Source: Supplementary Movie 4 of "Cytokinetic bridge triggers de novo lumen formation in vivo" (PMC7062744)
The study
The authors ask how cell division contributes to the building of Kupffer's vesicle, the left–right organizer of the zebrafish embryo, which forms a fluid-filled lumen. They needed fluorescent markers of the division machinery that work in living embryos.

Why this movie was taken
It is part of the basic description of two such markers. A single cell is followed through mitosis in a live zebrafish embryo; no drug treatment or laser ablation is described. GFP-MKLP1 (cyan) reports a mitotic kinesin-like protein that belongs to the centralspindlin complex; PLK1-mCherry (magenta) reports Polo-like kinase 1, an essential mitotic kinase. Three panels show the same field: left GFP-MKLP1, middle PLK1-mCherry, right merged. The printed clock runs from 0 to 720 s over 37 frames, so about 20 s apart if evenly spaced. A scale bar is drawn but its length is not given here. The embryo's stage and whether the cell belongs to Kupffer's vesicle are not stated.

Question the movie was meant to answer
Where is each of the two proteins found in a dividing cell of a live embryo, and how does this change over time?

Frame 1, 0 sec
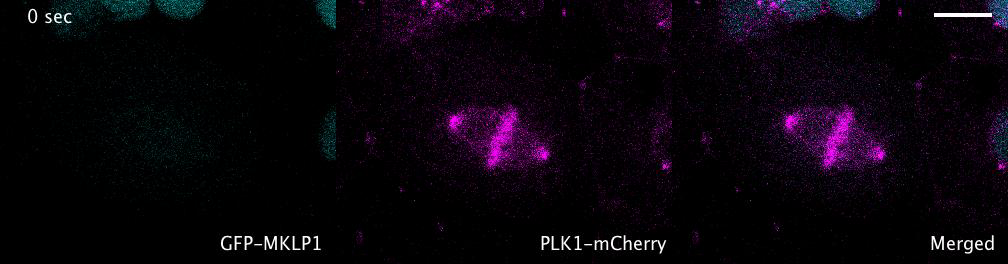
This cell is in metaphase, its chromosomes held at the equator of a bipolar spindle. PLK1-mCherry marks two compact spindle poles, where the kinase is known to promote centrosome maturation, and a dense band midway between them, where it probably sits on the kinetochores of the aligned chromosomes. There it helps stabilise microtubule attachment in other cells. Chromosomes and microtubules are not labelled, so PLK1 itself outlines the plate, and a weaker haze between plate and poles suggests some kinase in the spindle region.

GFP-MKLP1 is faint and spread through the dividing cell, at most slightly enriched around the spindle. Neighbouring cells instead hold it in bright, rounded bodies, probably interphase nuclei, where MKLP1 is stored in other cells. Nuclear envelope breakdown would have released that pool here. From other work, CDK1 phosphorylation keeps centralspindlin off spindle microtubules until anaphase. When CDK1 activity falls, MKLP1 and its partner RacGAP1 bundle midzone microtubules, while PLK1 moves there and helps recruit Ect2, which activates RhoA for furrowing.

The movie asks whether the tagged proteins follow this sequence in a live embryo: when PLK1 leaves the plate and poles, when MKLP1 first concentrates, and whether they share a site between the daughters.

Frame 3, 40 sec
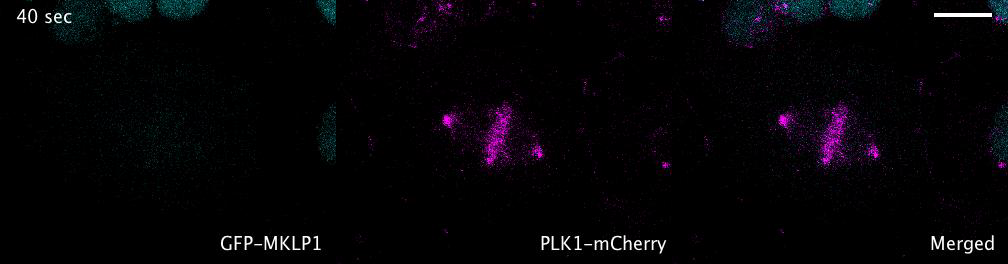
The cell is still in metaphase. Its chromosomes remain at the equator, because PLK1 keeps a single unsplit band midway between two poles whose spacing has barely changed. Sister chromatids have therefore not visibly separated, and the spindle has not begun to elongate. From other work, this is when the spindle checkpoint holds back the APC/C until every kinetochore is attached, keeping cyclin B and securin intact; whether this cell has already satisfied the checkpoint cannot be read from these markers.

By 40 s PLK1 looks weaker and grainier on the plate and the spindle haze has thinned, but signal in neighbouring cells falls as well, so detection probably accounts for much of this. Some release of PLK1 from kinetochores is possible, but would need to continue in later frames to be convincing.

MKLP1 remains faint and dispersed with no midzone band, which fits centralspindlin still being restrained by CDK1.

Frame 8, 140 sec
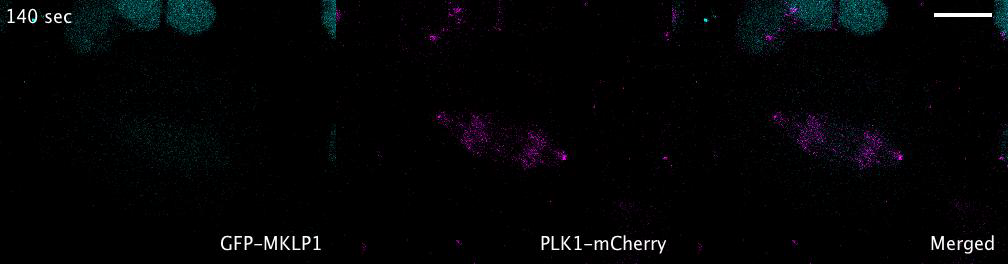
The cell has entered anaphase. PLK1-mCherry stays in one equatorial band through 100 s, broadens into a block at 120 s, and by 140 s forms two masses moving toward opposite poles. Cohesin cleavage by separase, after APC/C destroys securin, would cause this split; neither is labelled. The spindle lengthens by about a third from 40 s; roughly 13% is gained by 100 s while the plate is still single, and elongation is faster once it splits. Each mass also sits nearer its pole. Both anaphase A (shortening kinetochore fibres) and anaphase B (pole separation) therefore contribute.

PLK1 travels with the chromatids, supporting a kinetochore-associated pool. The plate recovers a little at 60 s, together with the background, but never regains its first brightness and keeps dimming to 100 s. The poles and the whole field dim in step, so bleaching or detection probably explains much of this and slow release from kinetochores is neither shown nor excluded. Splitting one band in two dilutes the signal further.

MKLP1 now forms a faint, elongated haze along the spindle, perhaps early microtubule binding as CDK1 activity falls. Neither protein yet makes a midzone band, so chromatid separation precedes visible centralspindlin assembly.

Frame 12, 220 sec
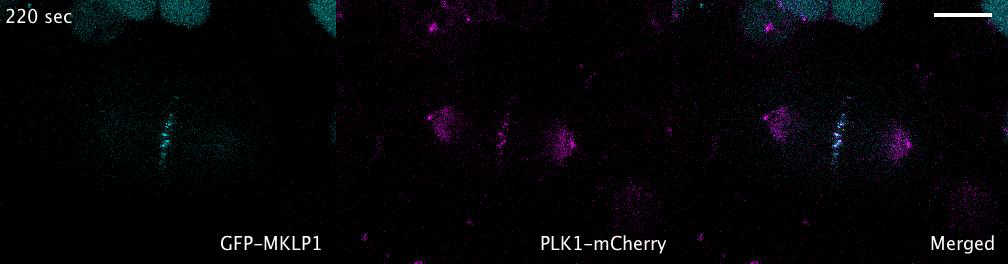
The cell is building its central spindle in late anaphase. MKLP1 first gathers in a faint, broad zone between the chromatids at 160 s, narrows to a weak band by 180 s, and by 220 s forms a sharp row of bright foci. Each focus is probably a bundle of overlapping antiparallel microtubules, with centralspindlin concentrating at their plus ends as CDK1 inhibition lifts. The row also grows longer across the spindle, so bundles are probably being added toward the equatorial cortex. A weaker, diffuse MKLP1 haze also lies over the two chromatid masses from 160 s. It has no nuclear outline, so it is more likely protein on the half-spindles, or in organelle-poor cytoplasm around them, than imported protein.

PLK1 appears at the midzone by about 180 s and overlaps the MKLP1 foci by 220 s; this signal is too weak to say which arrives first. In other cells PRC1 is the main anchor for PLK1 there, and PLK1 phosphorylates centralspindlin's Cyk-4 (RacGAP1) subunit so that it recruits Ect2 (PMC2680334). Much PLK1 nevertheless stays with the chromatids and poles, so only part of the pool relocates.

The chromatid masses close up against the poles by 180 s while the poles separate only slightly further, so anaphase A dominates here. The row has not shortened, giving no sign of furrow ingression yet.

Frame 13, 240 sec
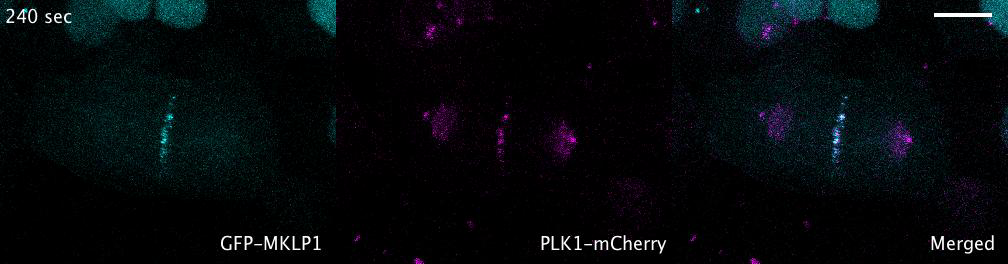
The cell is consolidating its central spindle. MKLP1 foci that were patchy at 220 s now form a fuller, more continuous row of about the same length, so midzone bundles are probably gaining centralspindlin rather than the row spreading further. PLK1 strengthens along this row, focus for focus with MKLP1, which makes their shared site much clearer. Known PLK1 docking on PRC1 would explain this, although PRC1 is unlabelled.

The chromatid masses and poles hold nearly the same spacing, so segregation has slowed while the midzone matures. PLK1 remains on both masses and the poles, so its relocation is still partial.

Diffuse MKLP1 now reveals the cell body, elongated along the spindle. Such a rise within 20 s is more likely a detection or focus change than new protein. The row ends short of the visible cell margins, and the equator is not indented: any RhoA signalling there has not yet produced a visible furrow.

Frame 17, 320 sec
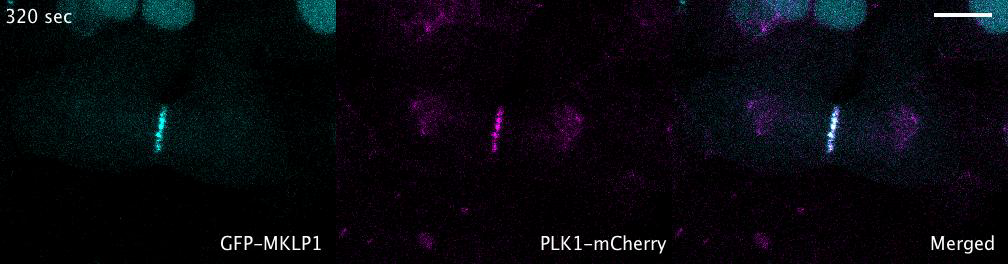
The cell has begun cytokinesis. A notch appears at the equator by about 260 s on the side facing the neighbours with bright MKLP1 nuclei, then deepens to the end of the midzone row by 320 s. The opposite margin is indented only shallowly, so ingression is asymmetric in this plane. An actomyosin ring driven by RhoA, probably activated through centralspindlin and Ect2, would explain this; none of these partners is labelled. From 260 to 300 s a short, thin line of MKLP1 also caps the row at the base of the notch, probably a small pool at the equatorial cortex, where centralspindlin can bind membrane in other cells. It is no longer separate at 320 s.

The MKLP1 row shortens by roughly a quarter, mostly after 300 s and at the notched end, while its foci brighten and crowd together. The furrow is probably gathering midzone bundles into a compact array, with further centralspindlin recruitment possible.

PLK1 follows the same compaction and strengthens there, while its polar spots fade and its chromatid signal becomes fainter and more diffuse. The kinase balance is therefore shifting toward the midzone, though transfer cannot be distinguished from local loss. The chromatid masses keep separating slowly, by about 15%, and the poles by about 10%, so anaphase B probably continues during furrowing.

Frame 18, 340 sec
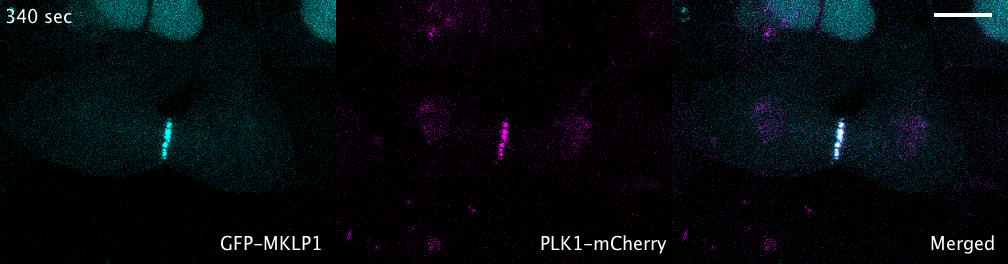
The furrow keeps closing on the central spindle, now in a small step. The MKLP1 row shortens by roughly 10%, mostly at the end beneath the deeper notch, and its foci merge into a few thicker segments. This fits a contractile ring pressing midzone bundles together. The notch has widened into a pocket between two rounding daughters, and the opposite margin is scalloped too, so both sides are probably ingressing, still unequally. The whole field shifts along with the neighbouring nuclei, so the row's displacement is mostly drift rather than spindle movement.

PLK1 stays matched to MKLP1 along the row, while the chromatid masses dim further and look rounder and more diffuse. Their spacing no longer increases, so anaphase B has paused or ended over this interval. Rounding could mean early nuclear reassembly, but MKLP1 has not accumulated in either mass as it does in the neighbours' nuclei, so there is no sign yet that import has resumed.

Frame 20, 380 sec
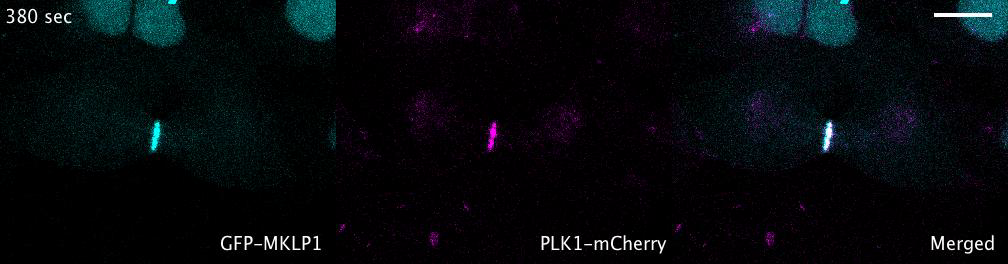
The contractile ring is now probably closing around the central spindle and compacting it toward a midbody precursor. The MKLP1 row shortens by roughly a quarter, mostly by 360 s, and its segments fuse into an almost continuous bar by 380 s. Measured against the line between the chromatid masses, nearly all the shortening is still at the end beneath the deeper notch, facing the neighbours' nuclei; the other end stays put. The opposite margin has, however, deepened until it almost touches that fixed end, so both sides ingress but only one is sweeping bundles along. A cytoplasmic bridge still spans the bar's length, with a weak MKLP1 haze reaching from the bar toward both daughters, probably along remaining spindle microtubules.

PLK1 compacts with MKLP1 and keeps its overlap, while its chromatid signal fades further and the remaining polar spot dims sharply by 380 s. Release or degradation through APC/C-Cdh1, known in other cells, could contribute, as could bleaching or focus. The masses do not separate further, supporting an end to anaphase B, and neither shows a nucleus-like accumulation of MKLP1.

A compact MKLP1 body without obvious PLK1 comes into view over a neighbour's nucleus at 360 s, perhaps an older midbody.

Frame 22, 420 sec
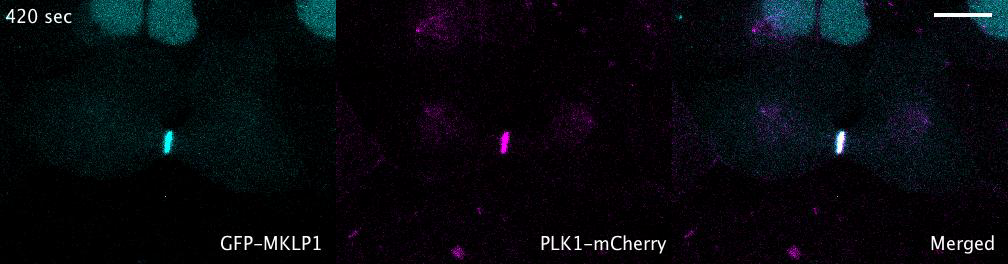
Furrow closure is compacting the central spindle into what is probably a nascent midbody. The MKLP1 bar shortens by about a fifth, roughly two thirds of it by 400 s. As before, the loss is at the end facing the neighbours' nuclei, while the other end keeps its distance from the line joining the chromatid masses. The deeper furrow therefore continues to drive bundles toward the opposite margin, which is already close against the bar. The bar also thickens slightly as it shortens, which fits microtubule bundles being pressed together.

PLK1 changes from a beaded to an almost solid bar and still overlaps MKLP1, so both proteins appear to be retained during compaction. The cytoplasmic bridge remains open in this plane, and nothing here indicates abscission.

The chromatid masses keep roughly the same spacing, with weak, diffuse PLK1. MKLP1 over them is a broad haze with no nuclear outline, so nuclear import has not visibly resumed. Faint compact PLK1 spots at the outer edges of both masses at 400 and 420 s suggest that some kinase remains at the centrosomes.

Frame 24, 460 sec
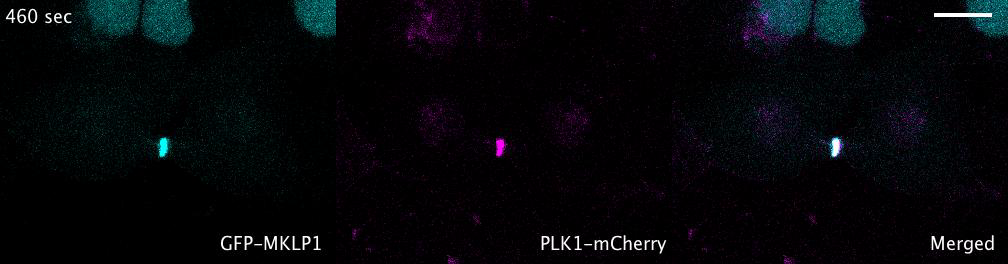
The furrow is still compacting the central spindle, but more slowly. The MKLP1 bar loses about 10% of its length by 440 s and slightly less by 460 s, while becoming a little thicker and blunter, as expected if the ring presses the remaining microtubule bundles together.

Closure remains one-sided: the end facing the neighbours' nuclei recedes, while the other end is displaced slightly away from those nuclei, although the chromatid masses do not move with it. The deeper furrow is probably pushing the bundles toward the opposite margin. In epithelia, furrows often ingress toward the apical surface (PMC6983721), which helps place the midbody, but no polarity marker here shows whether that applies.

PLK1 remains concentrated throughout the MKLP1 bar, so neither protein shows exclusion during compaction. Its signal in the masses dips and recovers, so this is not progressive loss. The masses keep nearly constant spacing and show no nucleus-like accumulation of MKLP1. The faint edge spot is no longer distinct at 460 s, leaving centrosomal retention uncertain.

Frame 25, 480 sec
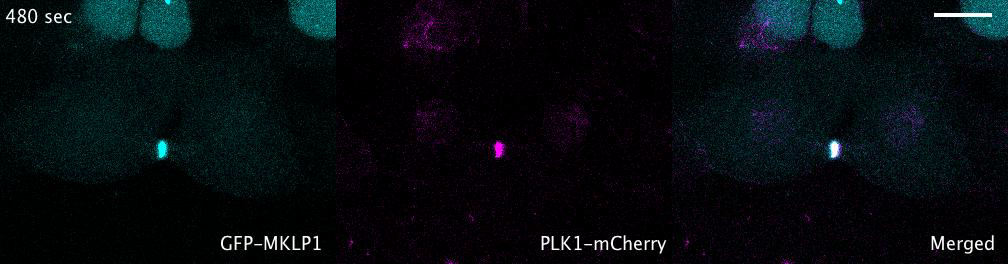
The furrow has nearly finished compacting the central spindle. The MKLP1 bar shortens by less than a tenth and becomes a blunt oval, probably because its microtubule bundles are now packed closely enough to resist further squeezing by the ring. The bar's displacement is mostly shared with the neighbouring nuclei, so it is largely drift.

Diffuse MKLP1 is more visible across both daughters, again more likely a change in detection or focus than new protein. It shows two rounded cell bodies meeting at the bar, with a deep cleft facing the neighbours' nuclei and a shallower notch opposite. The nascent midbody therefore lies close to the opposite margin, which supports strongly one-sided closure in this plane.

PLK1 still fills the same compact structure, so both proteins remain together. Its fainter signal in the daughter chromatin masses is within earlier fluctuations, and neither mass concentrates MKLP1, leaving no sign of renewed nuclear import or of abscission.

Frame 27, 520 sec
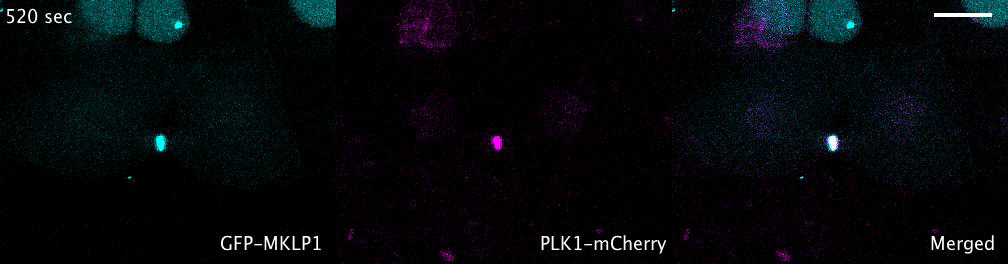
The nascent midbody is now close to its final compaction. The MKLP1 bar shortens by only about a tenth over 40 s while becoming slightly wider and rounder, so the ring is probably meeting tightly packed microtubule bundles and midbody matrix that resist further squeezing. PLK1 still fills the same oval. In human cells, PLK1 holds back CEP55 and ESCRT recruitment until it is degraded (PMC5058720); here it is retained, and the bar remains single and seated between the daughters, so nothing suggests severing.

The chromatin masses keep their spacing and contain only faint PLK1, with no nuclear outline in MKLP1. Diffuse MKLP1 in the daughters falls again, supporting a detection or focus change at 480 s.

A compact MKLP1 body without obvious PLK1 moves along a neighbour's nucleus toward the dividing cell, faster than that nucleus drifts. It may be an older midbody remnant moving on or inside a cell, but its origin was not seen. Beside the MKLP1-rich nuclei, another cell shows strengthening PLK1 in coarse threads and spots with little MKLP1. It is probably entering mitosis, with PLK1 on condensing chromosomes, since PLK1 fills nuclei before division in another movie from this study.

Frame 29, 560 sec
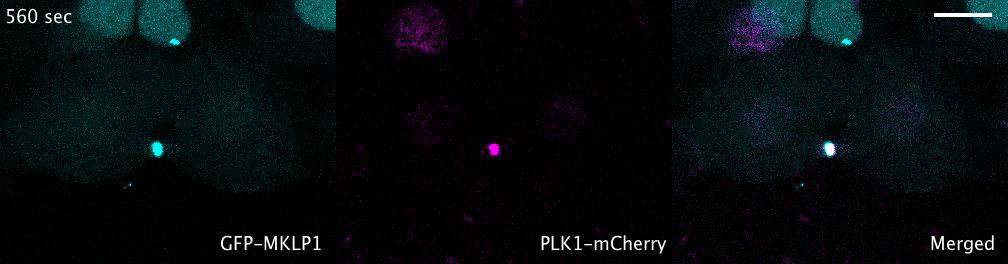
The nascent midbody has almost stopped compacting. The MKLP1 bar loses a little more length by 540 s, then keeps its blunt oval shape to 560 s, as expected if the ring has reached a tightly packed core of microtubules and midbody matrix. PLK1 rounds up with it and still fills most of the oval. A thin rim of MKLP1 extends past PLK1 at one end by 560 s, but it is too slight to show that the kinase is leaving. The bar stays single between the daughters, with clefts on both sides, so there is no sign of severing.

Diffuse MKLP1 rises again across both daughters, repeating the earlier fluctuations. Neither chromatin mass concentrates it, so nuclear import has not visibly resumed, and PLK1 there remains faint.

The neighbour's compact MKLP1 body travels around the edge of the nucleus to the side facing the dividing cell and flattens there. This favours a remnant outside that nucleus, though whether it is internalised or on the cell surface is unclear.

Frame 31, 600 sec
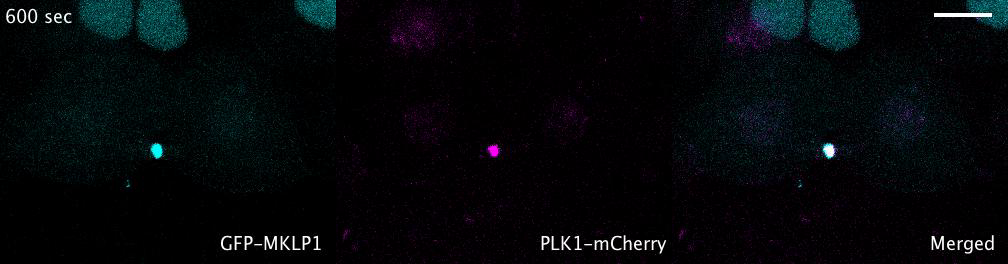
The nascent midbody holds its form over this interval. The oval keeps essentially the same size and shape from 560 to 600 s, so the ring is probably no longer compacting the packed microtubules and matrix quickly, and the bridge is being held rather than cut. MKLP1 and PLK1 remain together. The thin rim of MKLP1 without PLK1 lies mostly toward one daughter, and at 580 s PLK1 shows a fringe on the opposite side. A small offset between the two channels would give this pair, so the rim is no evidence that the kinase is leaving.

PLK1 stays faint and diffuse in both chromatin masses. One mass may carry slightly more MKLP1 than its surroundings at 600 s, but the difference is within earlier fluctuations, so renewed nuclear import is not established.

The neighbours' compact MKLP1 body comes clear of the nucleus at 580 s, near the gap between the two nuclei, and is gone by 600 s. This strengthens the case that it lies outside the nucleus; leaving the focal plane is likelier than breakdown within 20 s. The nearby PLK1-rich cell loses about a third of its signal from 560 to 600 s and its threads blur, which could be nuclear envelope breakdown or a shift out of focus.

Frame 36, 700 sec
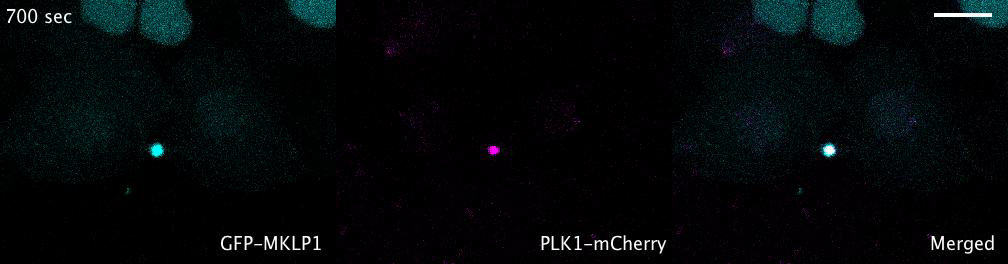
Both daughters are probably rebuilding import-competent nuclei. MKLP1 becomes slightly enriched in the chromatin masses from about 640 s and by 680–700 s stands out in both as a rounded area, without a matching rise in the surrounding cytoplasm. Nuclear envelopes have probably resealed enough to import free MKLP1, although they are unlabelled. The daughters remain far dimmer than the neighbours' nuclei, so recovery has only begun.

The midbody rounds up further, its oval shortening by about an eighth by 680 s. PLK1 shrinks more: its area falls from roughly three quarters of the MKLP1 area at 600 s to about 60% from 620 s on, leaving an MKLP1 rim. PLK1 could be starting to leave the periphery, but its signal also fades elsewhere, so bleaching or detection could contribute, and the core is too bright to show modest loss. The midbody stays single, with no sign of abscission.

PLK1 in the daughter nuclei weakens further. Small spots recur at their outer edges, mostly in one daughter and at the same place, which suggests some remains at a centrosome. In the neighbouring PLK1-rich cell the threads are lost by 640 s and one bright spot persists, perhaps a centrosome after envelope breakdown, although a focus shift could look similar.

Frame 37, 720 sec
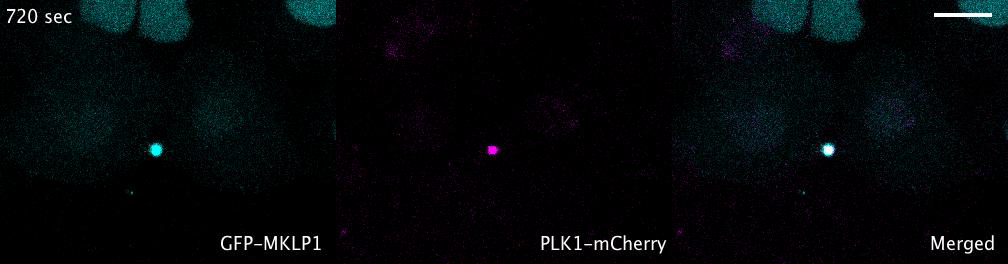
The daughters end the movie still joined at a compact midbody, which hardly changes over the last 20 s. MKLP1 and PLK1 share the same nearly round body, and its tiny displacement is mostly shared with the neighbours' nuclei. The thin MKLP1 rim persists but is uneven, so gradual PLK1 loss from the periphery remains only a possibility; PLK1 still fills the core and the body stays single. Abscission, which commonly takes much longer in other cells, is not seen.

MKLP1 stays slightly enriched in both daughter nuclei, which supports resumed import. They are still far dimmer than the neighbours' nuclei, and most concentrated MKLP1 remains at the midbody. The PLK1 spot at a nuclear edge is no longer distinct, so centrosomal retention stays unproven.

Across the movie, PLK1's main site shifts from poles and chromosomes to the midzone, where MKLP1 assembles only after chromatids separate; whether the same molecules transfer is not shown. Both then compact into the midbody, making them useful markers of successive division stages.

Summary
The cell passes from metaphase to a midbody-linked pair of daughters in 12 minutes. At 0 s, PLK1 marks the spindle poles and aligned chromosomes, while MKLP1 is dispersed, as expected if CDK1 restrains centralspindlin. The plate splits between 100 and 140 s, and PLK1 travels with the chromatids. MKLP1 gathers between them from 160 s and forms a row of foci by 220 s, probably bundled midzone microtubules. PLK1 joins this row from about 180 s, while part of its pool stays on chromatin and poles.

A furrow appears by about 260 s, consistent with midzone signalling to RhoA and an actomyosin ring, neither of which is labelled. It closes mainly from one side, compacting the row into a bar by 380–420 s, a blunt oval by 480–520 s and a nearly round midbody by 700 s. MKLP1 becomes slightly enriched in both daughter nuclei from about 640 s, probably through renewed import. No abscission is seen by 720 s.

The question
The movie answers this clearly for the main sites, for one cell. PLK1 is at poles and chromosomes in metaphase (0 s), on separating chromatids in anaphase (140 s), at the midzone with MKLP1 (220–240 s), and mainly at the midbody later (420–720 s). MKLP1 is diffuse until about 160 s, then concentrates at the midzone, with a brief thin line at the furrow base (260–300 s), and stays through midbody formation; it weakly re-enters daughter nuclei late.

It answers only partly which protein reaches the midzone first, whether PLK1 transfers there or is lost elsewhere, and whether some stays at centrosomes. Weak signal, detection changes and bleaching limit these points. Kinetochore binding is inferred.

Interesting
First, the furrow closes unevenly. Relative to the chromatid axis, the row's end facing the bright neighbouring nuclei recedes throughout, while the other end stays nearly fixed until about 420 s and then shifts slightly outward, so the midbody ends near the opposite margin. This could reflect tissue polarity or neighbour adhesion. I am fairly sure of the asymmetry in this plane, but not of its cause. Volumetric imaging with myosin, membrane and polarity markers, plus neighbour ablation, would test it.

Second, PLK1 fills the midbody core throughout, but from about 620 s its area falls to roughly 60% of MKLP1's. PLK1 could be leaving the periphery, or its weaker signal may only look smaller. My confidence is low. Longer super-resolution imaging through abscission, with swapped fluorophores and a PLK1 activity sensor, would help.

Third, two events lie next to the dividing cell. A compact MKLP1 body without obvious PLK1 passes around a neighbour's nucleus (seen at 360–380 s, perhaps the same one at 480–580 s). It may be an older midbody remnant; confidence is moderate that it lies outside the nucleus, low for its origin. Another cell builds up thread-like PLK1 to 560 s and loses it by 640 s, leaving one bright spot. It is probably entering mitosis, but focus drift could mimic the loss. Lineage tracking with membrane, lysosome and chromatin markers in three dimensions would test both.

